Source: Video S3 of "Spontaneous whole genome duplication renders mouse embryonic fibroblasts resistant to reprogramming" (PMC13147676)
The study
The authors culture primary mouse embryonic fibroblasts (MEFs, isolated from E13.5 embryos), examine their DNA content, nuclear number and cell cycle, and ask how genome doubling relates to reprogramming into pluripotent stem cells.

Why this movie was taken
It belongs to a set following individual MEFs through the cell cycle. The cells stably express the FUCCI reporter: mCherry-Cdt1(30–120), red/orange, marks G1; mAG-Geminin(1–110), green, marks S/G2/M. Where both signals overlap, the merge can look yellow. Fluorescence is overlaid on grey phase contrast in a single panel. No drug treatment is indicated for this set. Imaging was on an Incucyte SX5, 10× objective, one frame every 20 min; the printed clock runs from 0d 0h 0m to 1d 5h 0m. Scale bar 300 µm.

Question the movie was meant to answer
How do the FUCCI colours, shape and nuclei of individual cells change over about 29 h, and does a followed cell divide, and if so how?

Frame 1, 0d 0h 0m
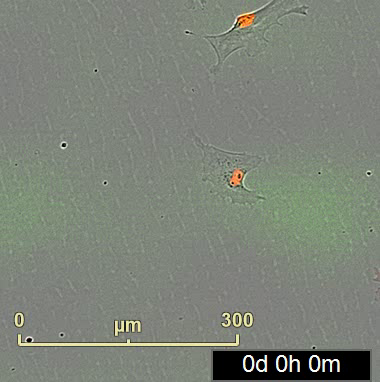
Two primary mouse fibroblasts are in G1, spread on the substrate with almost no neighbours. Both nuclei are filled with mCherry-Cdt1 and show no detectable nuclear mAG-Geminin; the diffuse Geminin-channel haze lies outside the cells and is background, not cell-cycle signal.

FUCCI reads out two ubiquitin ligases that alternate through the cycle. In G1, APC/C-Cdh1 destroys the Geminin fragment while the Cdt1 fragment accumulates. From S phase, SCF-Skp2 removes Cdt1, and Geminin builds up until the APC/C turns on again during mitosis. Loss of Cdt1 and gain of Geminin would therefore mark commitment to replication. Geminin loss alone would not prove division, because a cell can also leave G2 or mitosis without separating into daughters, doubling its genome. Shape and nuclear number have to settle that.

The central cell is probably polarised for migration: a broad, ruffled lamella faces away from a smooth concave edge, beside which the nucleus sits among cytoplasmic granules, probably vesicles or lipid droplets. Its Cdt1 signal is elongated and slightly lobed, with two dark Cdt1-poor spots that may be nucleoli. It could be one nucleus or two pressed together; this frame cannot decide, and FUCCI does not report ploidy.

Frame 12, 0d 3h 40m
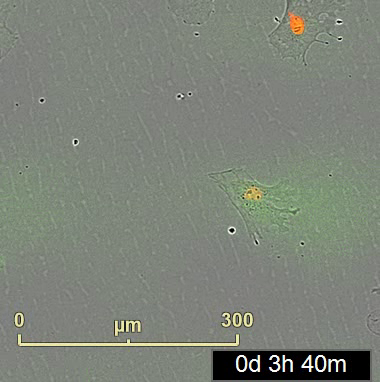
The central fibroblast is probably crossing from G1 into S phase. Its nucleus still holds mCherry-Cdt1 but now also carries mAG-Geminin, giving a mixed signal that appears by about 2 h, wavers at 2 h 20 min and is clear again at 3 h. By 3 h 40 min the Cdt1 signal has dimmed. This fits APC/C-Cdh1 shutting off, so Geminin survives, while SCF-Skp2 begins clearing Cdt1; FUCCI does not show DNA synthesis directly. Background haze now overlaps the cell and tints its cytoplasm, but the mixed nuclear signal at 3 h arose outside it. The upper cell, probably the same one as before, remains Cdt1-positive, so the two cells are not synchronised.

The central cell stays flat and has turned its protrusive front toward its formerly concave side, with no mitotic rounding. Its Cdt1 signal holds together as one oval around dark spots at 2–3 h, favouring a single nucleus with nucleoli, though the lobed outline at 3 h 40 min leaves some doubt.

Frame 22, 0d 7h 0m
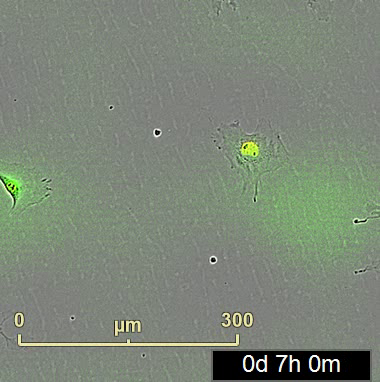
The central fibroblast is moving further through the G1/S transition, probably into early S phase. Nuclear mAG-Geminin rises against mCherry-Cdt1, so the mixed signal at 4 h 20 min becomes Geminin-dominated by 7 h, when the nucleus lies outside the brightest background haze. APC/C-Cdh1 is therefore probably staying off. Cdt1 has not been cleared, and its recovery after 3 h 40 min means the dimming noted then was not a reliable sign of SCF-Skp2 action. Such prolonged overlap suggests slow Cdt1 degradation, or delayed S-phase entry.

Meanwhile the cell keeps remodelling its adhesions and protrusions: it narrows, throws out a long process at 4 h 40 min, then respreads without mitotic rounding. The nucleus stays one oval around the same few dark spots, strengthening the single-nucleus reading.

Cell cycles remain unsynchronised: two upper neighbours are still Cdt1-positive at 6 h 20 min before a field shift hides their nuclei, while a polarised cell entering at the side is strongly Geminin-positive, probably in S or G2.

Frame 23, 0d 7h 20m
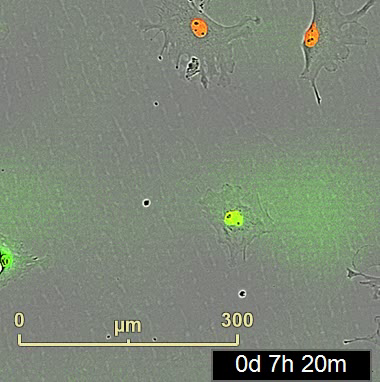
The central fibroblast continues through G1/S, its balance tipping further toward mAG-Geminin. The nucleus still carries both reporters, but Geminin outweighs mCherry-Cdt1 more clearly than at 7 h. A field shift has put the nucleus at the edge of the haze, which may add slightly to this change. The haze did not follow the cells, supporting its reading as background. Continued Geminin accumulation fits APC/C-Cdh1 staying off, with SCF-Skp2 probably clearing Cdt1 only slowly; one interval cannot establish that rate.

The cell stays spread, pulling in its thin lower process as adhesions probably release there. Two dark, probably nucleolar spots persist within one nuclear outline, with no sign of mitosis.

The two upper neighbours, visible again, remain Cdt1-positive without detectable Geminin, consistent with continued G1. The side cell stays strongly Geminin-positive, but is too cropped to judge whether it is rounding for mitosis.

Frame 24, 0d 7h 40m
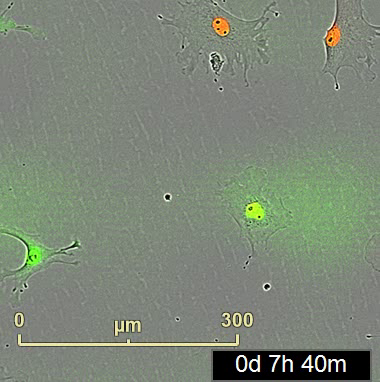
The central fibroblast remains in a prolonged G1/S transition. Its nucleus still carries both reporters with mAG-Geminin dominant, much as 20 min ago. A further field shift moves it slightly deeper into the background haze, so any small apparent Geminin gain is not evidence of progress; mCherry-Cdt1 clearance is still incomplete. Meanwhile the cell probably repolarises: its lamella advances toward the upper neighbours while the opposite side gathers into a thin, beaded tail, as expected if actin drives the front and rear adhesions resist before releasing. The nucleus keeps one outline with dark, probably nucleolar spots.

The side cell, now largely in view, is not rounding for mitosis. It is flat, with forked processes and a taut concave edge, and its strongly Geminin-positive nucleus retains dark, nucleolus-like bodies. That supports S or G2, which FUCCI cannot separate.

Both upper neighbours stay Cdt1-positive, consistent with G1, while reshaping their edges, so motility continues in different cycle phases.

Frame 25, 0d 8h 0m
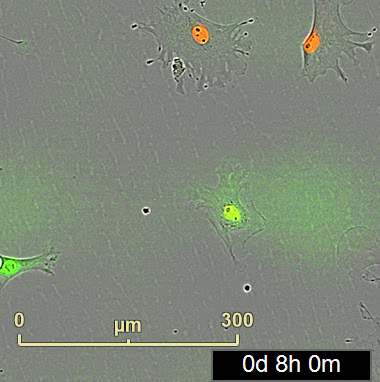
The central fibroblast is still held in its G1/S overlap: mAG-Geminin and mCherry-Cdt1 remain together in one nucleus, with no clear shift in balance. The field shift has carried that nucleus further from the brightest haze, yet Geminin persists, so it is a real nuclear signal. SCF-Skp2 has still not cleared Cdt1, so S-phase entry remains probable rather than shown.

Its motility machinery changes faster. The broad lamella has split into two ruffled lobes with an indented margin between them, probably because actin-driven protrusion is now competing between two fronts. The rear tail has swung aside and lost its beaded end, so the repolarisation proposed earlier is not settled.

The Geminin-positive side cell fills its forked process into a ruffled fan while its upper arm withdraws; it remains flat, with nucleolus-like bodies, against mitosis. Both upper neighbours remain Cdt1-positive, and one has retracted its lower process while staying in apparent G1.

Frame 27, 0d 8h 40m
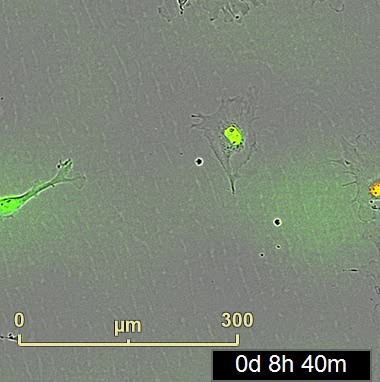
The central fibroblast is probably edging further through G1/S. Its nucleus still holds both reporters, but the balance, flat or slightly more mixed at 8 h 20 min, now favours mAG-Geminin more clearly. The nucleus has left the haze, which should bias against Geminin, so the shift is probably real, though it rests on one frame. The cytoplasmic tint vanished on leaving the haze, confirming that it was background. mCherry-Cdt1 clearance remains incomplete.

The cell's competing lobes have largely merged into one broad front, while its rear tail first stretched into a thin curved strand and then shortened to a straight spike, consistent with adhesions releasing there. This revives the earlier polarised reading. The single nuclear outline persists, without rounding.

The Geminin-positive side cell draws its fan into a long, forked process, still not rounded. A newly visible neighbour carries Cdt1 with apparent Geminin, possibly another G1/S cell, but its nucleus is cropped and near the haze. The upper neighbours were still Cdt1-positive at 8 h 20 min, before their nuclei left view.

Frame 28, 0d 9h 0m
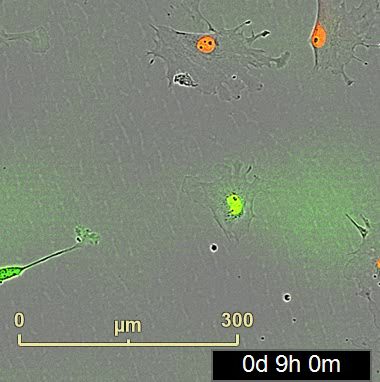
The central fibroblast remains in its G1/S overlap, now at least six hours since clear double labelling at 3 h. Its nucleus still holds mAG-Geminin with substantial mCherry-Cdt1, and the balance tips no further even though it is back near the haze, so the 8 h 40 min shift does not yet form a trend. SCF-Skp2 clearance therefore still looks slow or incomplete.

The cell's rear adhesions have released within 20 min: the narrow tail spike is gone, leaving a short, tapered rear. The forked side process has filled into a thin lamella and the front is ruffled, consistent with renewed actin-driven spreading. There is no rounding.

The Geminin-positive side cell has thinned its forked process into a taut strand ending in a ruffled fan, probably drawn out by contraction against a still-anchored tip. Its slimmer body is elongated, against mitosis. Both upper neighbours are back in view and remain Cdt1-positive, with dark, probably nucleolar spots. The cropped right-hand neighbour now shows only Cdt1, weakening its suggested G1/S state.

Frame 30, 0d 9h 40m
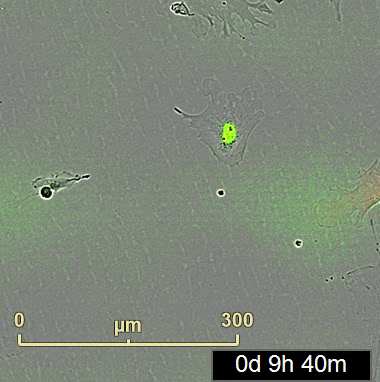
The side cell has probably just divided, releasing two daughters into G1. Within 20 min of lying flat, it becomes two similar rounded bodies side by side at 9 h 20 min, still carrying Geminin and leaving a thin strand, like a mitotic retraction fibre, to its old anchored tip. By 9 h 40 min Geminin is undetectable, as expected once APC/C destroys it, and one body has probably respread along that strand while the other stays round. Furrowing was not seen and the pace is fast, so death with fragmentation and reporter loss remains possible; Cdt1 has yet to appear in either body. The thinning I took as against mitosis was probably pre-mitotic retraction.

The central fibroblast tips further toward mAG-Geminin at 9 h 20 and 9 h 40 min, even outside the haze, so mCherry-Cdt1 is now probably being cleared into S phase, though some remains. It stays flat, with one nucleus, lobed front and newly drawn-out side process.

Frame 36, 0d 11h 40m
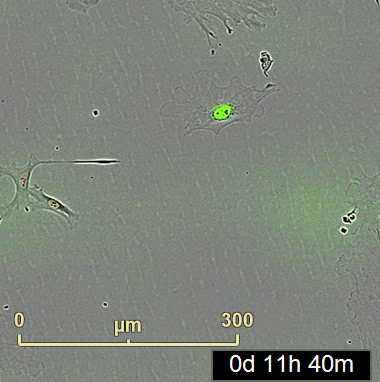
The central fibroblast has now very probably entered S phase, after roughly eight hours of reporter overlap. mCherry-Cdt1 completes a slow, fairly steady decline that can be traced back to about 4 h 20 min: only about a third of its starting signal is left at 9 h 40 min, and almost none by 11 h 40 min, when mAG-Geminin stands nearly alone outside the haze. SCF-Skp2 clearance has therefore probably finished, although DNA synthesis itself is not shown. The cell elongates sideways with several protrusive lobes, and its single nucleus turns without rounding.

The side cell did divide: both bodies respread by 10 h 20 min, each with one visible nucleus, and faint Cdt1 appears in both by about 11 h. This rules out my death-with-fragmentation alternative and fits two daughters in early G1, with Cdt1 accumulating slowly. They pull apart along a shared strand but still touch, so final abscission is unproven.

A Geminin-positive cell beyond the upper neighbours at 10 h is replaced by 11 h with a rounded body beside a spreading, Geminin-negative one, possibly another division. The upper neighbours remain in apparent G1.

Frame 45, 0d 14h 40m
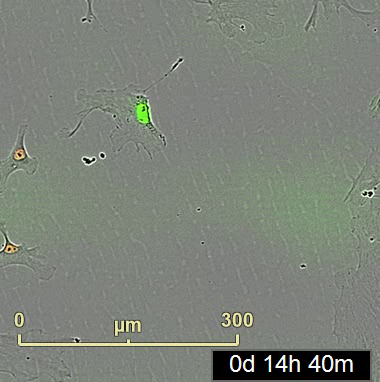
The central fibroblast is in S or G2 with APC/C-Cdh1 still off: for three hours its nucleus has carried strong mAG-Geminin with no detectable mCherry-Cdt1, confirming the end of the long overlap. Perinuclear Geminin haze at 12 h 20 to 12 h 40 and again at 13 h 40 is transient while the nuclear signal persists, so it does not indicate nuclear envelope breakdown.

Meanwhile the cell polarises and migrates toward the daughters, its nucleus moving about 100 µm over the substrate between 12 h and 14 h 40. By 12 h 40 one margin becomes a taut, concave rear with the nucleus against it, and lamellae spread on the opposite side. By 14 h 40 the arm behind it has thinned to a beaded thread, as expected when actomyosin pulls the body away from lingering rear adhesions. It remains flat, with one nucleus.

The daughters have moved well apart, each with one nucleus and rising Cdt1 without Geminin, progressing in G1. One has lost its long strand, leaving a detached piece that is probably its torn-off tip. Abscission is now very likely, though processes of both leave the view.

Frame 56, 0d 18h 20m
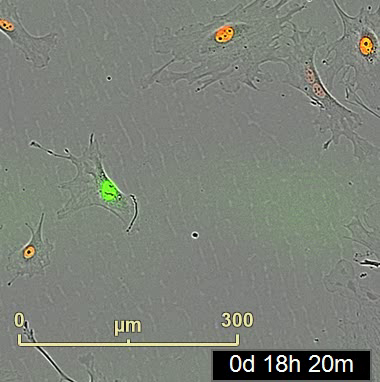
The central fibroblast remains in S or G2, with APC/C-Cdh1 apparently still off. Nuclear mAG-Geminin has stayed strong, without detectable mCherry-Cdt1, for over six and a half hours. The nucleus keeps a sharp outline with dark, probably nucleolar bodies and the cell stays flat, so it has not entered mitosis. Its beaded tail broke by 15 h 20 min, and it repeatedly rebuilt a taut rear edge beside the nucleus.

Beside the right upper neighbour a cell probably fails cytokinesis and becomes binucleate. At 15 h 40 min it is a compact, refractile, two-lobed body still holding Geminin, about the size of the dividing side cell, with straight fibres on the substrate around it like retraction fibres. At 16 h 20 min a single granular, respreading body lies close by, and by 16 h 40 min one refractile cell there holds two faintly Cdt1-positive nuclei that stay together to 18 h 20 min. Furrow regression between frames would explain this, with APC/C having destroyed Geminin; the regression was not seen, and overlapping daughters remain possible.

The side cell's daughters lie fully apart at 15 h 20 and 16 h, settling abscission, and Cdt1 without Geminin keeps them in G1. One contracts sharply at 16 h 40 min, then respreads, so this was motility rather than mitosis.

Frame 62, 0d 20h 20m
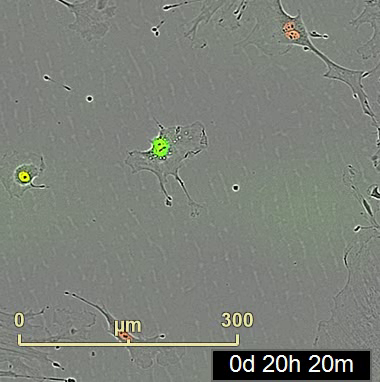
One daughter has probably begun G1/S, about ten hours after its birth, as APC/C-Cdh1 shuts off and Geminin survives. Its Cdt1-only nucleus becomes mixed by 19 h 20 min and stays so through 20 h 20 min. The mixture is confined to the nucleus, and at 18 h 40 min it was still Cdt1-dominated in a similar position relative to the haze, so background is an unlikely cause. Its probable sister remains Cdt1-positive without clear Geminin, so the pair is no longer synchronised.

The central fibroblast stays in S or G2, its nucleus strongly Geminin-positive; at most a trace of Cdt1 reappears by 20 h 20 min. Its stretched rear thread snaps between 19 h 40 and 20 h, leaving fragments on the substrate. The body then shortens and redirects its lamella, but it remains flat with nucleolus-like bodies, so this is probably tension release and repolarisation rather than mitotic rounding.

The paired faint Cdt1 nuclei stay together as their shared body narrows, then respreads, favouring one binucleate cell over overlapping daughters. That fits the failed cytokinesis suggested by the two-lobed, Geminin-positive body seen there at 15 h 40 min.

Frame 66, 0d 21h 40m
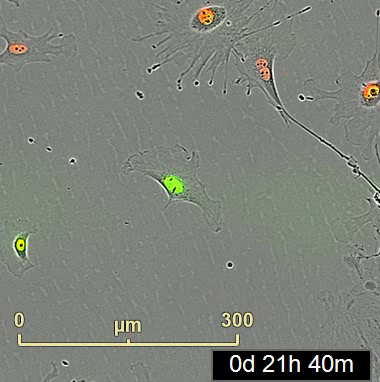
The central fibroblast is still Geminin-positive, so its APC/C-Cdh1 is apparently off, but mCherry-Cdt1 is creeping back into its nucleus. The Cdt1 signal climbs in small steps through 21 h 40 min while Geminin stays level, so the reporters now overlap again, faintly, at the far end of S/G2. The other daughter cell's Cdt1 is not rising, so the field has not simply brightened. SCF-Skp2 targeting of Cdt1 is probably weakening, as it would if cyclin A-Cdk activity fell, because that kinase marks Cdt1 for Skp2 (PMC1621056); kinase activity is not reported here. The single nucleus keeps sharp, nucleolus-like bodies, with no sign of mitotic entry. Between 21 h 20 and 21 h 40 min the remaining tail and side spike collapse into a taut concave edge beside the nucleus, rebuilding the polarity the cell has lost and regained before.

The daughter still carries both reporters after more than two hours, so it remains in apparent G1/S with Cdt1 clearance incomplete. It narrows around one nucleus without rounding.

The paired Cdt1-positive nuclei realign together as their shared body draws out a long, thin process, further supporting one binucleate cell in G1 or quiescence. The other upper neighbours remain Cdt1-dominated; one has a margin fringed with beaded fibres, probably left anchored as its edge withdrew.

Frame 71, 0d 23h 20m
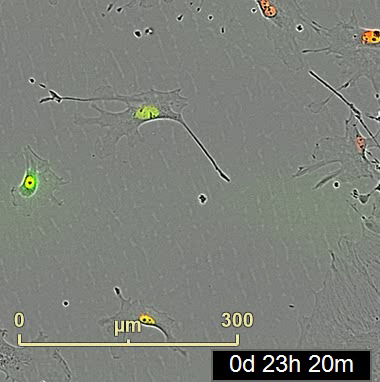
The central fibroblast is probably leaving its Geminin-positive state without mitosis. mCherry-Cdt1 has kept rising through the interval, to about half of its original G1 level by 23 h, while nuclear mAG-Geminin stayed strong; only then, by 23 h 20 min, does Geminin drop sharply. The daughter stays bright, so general dimming is unlikely, and the cell remains flat around one nucleus with nucleolus-like bodies. This order fits falling Cdk activity, since Cdks both mark Cdt1 for SCF-Skp2 and hold APC/C-Cdh1 off (PMC1621056): Cdt1 would be spared first and Geminin destroyed once Cdh1 reactivates. That is a guess about cause, and whether replication was complete is not shown. The side cell showed no such Cdt1 return before it divided.

The taut rear edge persists as one arm thins into a tail and the opposite lamella leaves a long strand with a branched, probably anchored tip.

The daughter keeps both nuclear reporters, but Cdt1 is now declining and Geminin also fills its cytoplasm. A cell with both reporters enters below at 23 h 20 min, probably its sister, out of view since 20 h 40 min and then only Cdt1-positive; if so, it has begun G1/S about four hours later. The binucleate cell's long process thins by 22 h 20 min and has parted by 23 h; both nuclei stay together.

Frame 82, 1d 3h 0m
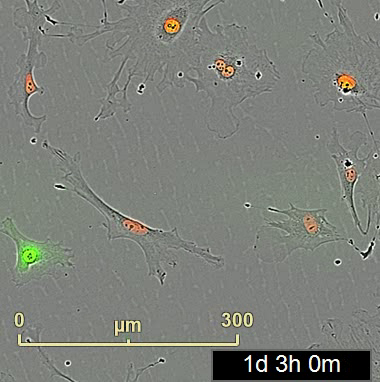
The central fibroblast has left its Geminin-positive state without visible division, most likely slipping from G2 into a G1-like state. Geminin falls away over about an hour and is almost gone by 1d 0h, leaving Cdt1 alone; this holds for three hours, ruling out a brief focus fluctuation. The cell stays flat, keeps its tail at the switch and retains one nucleus with dark, nucleolus-like bodies, arguing against both division and a binucleating cytokinesis failure. APC/C-Cdh1 has probably reactivated and destroyed Geminin; in other cells with DNA damage, p53 and p21 drive this exit from G2 (PMC5418196), though no damage or p21 is reported here. If replication was complete, the cell is now mononuclear with doubled DNA, which FUCCI cannot measure. It remains motile, replacing its thin tail with a lamella and elongating.

The daughter moves on into probable S or G2: Cdt1 continues to fall and its nucleus is Geminin-dominated by about 1d 2h 40m, with Geminin also spread through the cytoplasm. Its probable sister follows, mixed at 1d 0h and Geminin-dominated with little Cdt1 by 1d 1h 40m. The binucleate cell remains Cdt1-positive, both nuclei within one spread body.

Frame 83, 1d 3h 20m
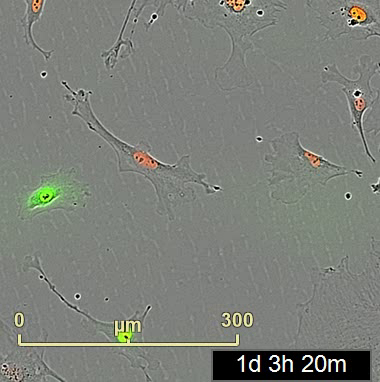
The central fibroblast holds its G1-like state more than three hours after losing Geminin, so the exit from G2 without division looks stable. Its single nucleus stays Cdt1-positive with dark, probably nucleolar bodies. Its nucleus hardly moves relative to the substrate while the cell withdraws two processes and spreads a lower lamella, so this is probably local adhesion turnover rather than migration.

The daughter stays strongly Geminin-positive with little Cdt1, consistent with continued S phase or G2. It pulls in its long upper arm and gathers Geminin-bright cytoplasm beside a nucleus that keeps nucleolus-like bodies; the cell remains spread, so this is not mitotic rounding.

A Cdt1-positive neighbour probably polarises: its nucleus becomes angular against a newly taut edge as a lamella spreads opposite, suggesting actomyosin tension there. The binucleate cell extends its lower process, its nuclei now partly cropped.

The field shift brings back the daughter's probable sister, still Geminin-positive and trailing a long, beaded process. Both descendants of the side cell's division are therefore probably in S or G2 at the same time, so neither has stayed in G1.

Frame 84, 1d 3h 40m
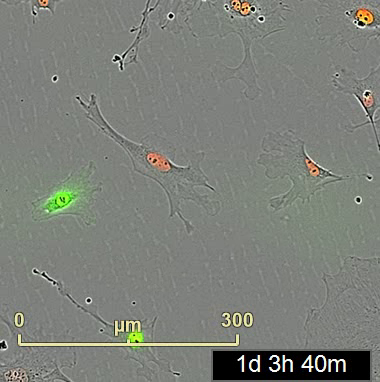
The right-hand neighbour is now probably migrating in the direction it polarised, supporting the earlier reading. Its Cdt1-positive nucleus moves toward its lamella while the tail tip stays almost fixed on the substrate, and the tail thins. This is what actomyosin contraction would do against lingering rear adhesions. Its front has split into two lobes.

The central fibroblast keeps its G1-like state: one Cdt1-positive nucleus with nucleolus-like bodies, almost unmoved. It draws a longer forked lower process and spreads a flank lamella while a side process shortens, so local adhesion turnover continues.

The daughter stays strongly Geminin-positive, in S or G2. It respreads at two corners as its nucleus edges forward, so its earlier gathering has not yet led to rounding.

The daughter's probable sister, also still Geminin-positive, loses the terminal fan of its long process, which condenses into a thick, beaded tip, probably as adhesions there fail. The binucleate cell, both nuclei clearly Cdt1-positive again, narrows its lower process.

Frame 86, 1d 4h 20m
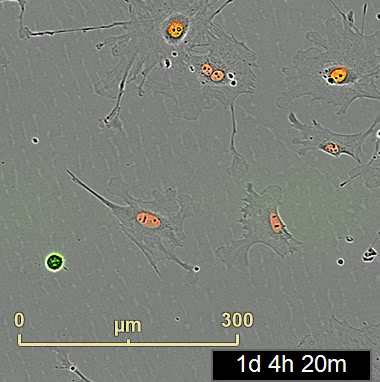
The daughter has probably entered mitosis. In 40 minutes it draws in its lamella, leaving small beads at its margin by 4 h, then becomes a compact, highly refractile sphere by 4 h 20 min, as expected when adhesions disassemble and cortical actomyosin stiffens. Geminin is still present but already much weaker than at 4 h, as it was when the side cell rounded and divided, which fits APC/C starting to destroy it; the dark sphere may also hide some signal. Chromosomes and furrow are unseen, so rounding before death remains possible, though it shows no blebs or fragmentation. If this is mitosis, its roughly nine hours since clear double labelling probably included S and G2, so much of that overlap was not merely G1/S.

The central fibroblast took the other path: it stays flat with one Cdt1-positive nucleus, moving slightly away from an arm that thins into a taut tail.

The right-hand neighbour's tail breaks by 4 h, leaving its tip on the substrate as the nucleus advances, supporting migration. The binucleate cell still keeps both Cdt1-positive nuclei.

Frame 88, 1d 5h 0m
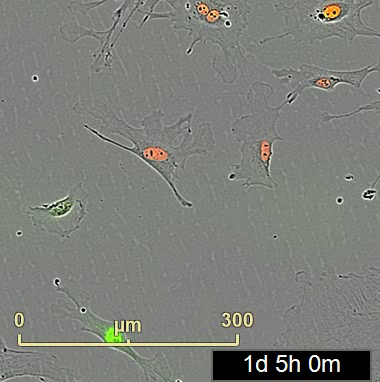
The daughter has probably come out of mitosis without dividing. Its sphere becomes knobbly by 4h 40 min, probably through cortical blebbing, and by 5h one body has re-formed adhesions and spread a thin lamella around a refractile, granular centre. Its Geminin has fallen to a faint trace since rounding, without clear Cdt1 yet, which fits APC/C destroying it at mitotic exit; mere detachment would not explain that loss. The binucleate neighbour passed through a similar granular, respreading stage at 16 h 20 min, just before two nuclei became visible, so failed cytokinesis is a strong candidate, with mitotic slippage the alternative. Its nuclear number is unreadable here, and overlapping daughters are not excluded. Respreading argues against immediate death.

The central fibroblast ends in its G1-like state with one Cdt1-positive nucleus, five hours after losing Geminin without visible division. Its lower processes have resolved into a taut concave edge and single tail, with lamellae opposite, so actomyosin polarity is being rebuilt.

The right-hand neighbour's nucleus keeps advancing from its taut edge. The binucleate cell replaces its long process with a broad lamella, both nuclei still Cdt1-positive.

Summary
In FUCCI, APC/C-Cdh1 destroys Geminin in G1, while SCF-Skp2 clears Cdt1 from S phase, so the reporters track these ligases rather than DNA content. The central fibroblast began in G1. It carried both reporters clearly from about 3 h; Cdt1 declined slowly from about 4 h 20 min, leaving Geminin almost alone by 11 h 40 min, probably in S phase. It stayed flat and motile, repeatedly rebuilding a taut rear edge and opposite lamella. From about 20 h Cdt1 climbed back while Geminin stayed high; Geminin then fell between 23 h and 24 h. The cell kept one nucleus and this G1-like state to 29 h, probably because APC/C-Cdh1 reactivated in G2.

The side cell instead rounded and divided at about 9 h 20 min. Its two daughters accumulated Cdt1 and separated fully by 15 h 20 min. One carried both reporters by 19 h 20 min, became Geminin-dominated, rounded at 28 h 20 min, lost most Geminin and respread by 29 h without visible division. A cell that is probably its sister carried both reporters by 23 h 20 min and was Geminin-dominated by 25 h 40 min. A neighbour was a two-lobed, Geminin-positive rounded body at 15 h 40 min and a binucleate, Cdt1-positive cell from 16 h 40 min, probably after failed cytokinesis.

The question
The movie answers this clearly for reporters and shape, but only partly for genome doubling. The followed central cell went from Cdt1 (0 h) through overlap (8 h) to Geminin (14 h 40 min), through a second, rising overlap (20 to 23 h), then back to Cdt1 (24 to 29 h). It showed no rounding, furrow or daughters, and ended with one nucleus, so it did not visibly divide. Mitotic skipping from G2 fits best, because the frames around the switch show a flat cell. FUCCI cannot show that replication finished, so a doubled genome remains an inference. The same culture also shows ordinary division (side cell, 9 h to 15 h 20 min) and probable failed cytokinesis (15 h 40 to 16 h 40 min), so two different routes to genome doubling may be in view.

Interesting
1. Cdt1 returned to the central nucleus for about three hours before Geminin fell, whereas the side cell showed no Cdt1 return before it divided. Falling Cdk activity could do both in this order, because Cdks mark Cdt1 for SCF-Skp2 and restrain APC/C-Cdh1 (PMC1621056), and p53 and p21 drive G2 exit after DNA damage in other cells (PMC5418196). The order is clear; the cause is a guess. A Cdk activity sensor with a p21 reporter would test it, and would also show whether the eight-hour overlap early on reflects replication stress.

2. The central nucleus grew from roughly 280 µm² in outline at 0 h to nearly 600 µm² at 21 h and was about 460 µm² at 29 h. It ended larger than the right-hand neighbour's nucleus (about 290 µm²), but within the range of the two upper Cdt1-positive neighbours (about 400 to 500 µm²), so size alone does not show doubled DNA. Flattening changes it too. Measuring nuclear volume and DNA content, or counting chromosomes by FISH, in the same tracked cell would test it.

3. One daughter rounded, lost Geminin and respread without visible division. Failed cytokinesis is the leading reading, with moderate confidence: the binucleate neighbour passed through a similar granular stage, and in a companion movie a cell rounds, loses Geminin, blebs and respreads with two nuclei over about three hours. Mitotic slippage is the alternative. A histone and membrane reporter imaged every few minutes, or a few more hours of tracking, would separate them.

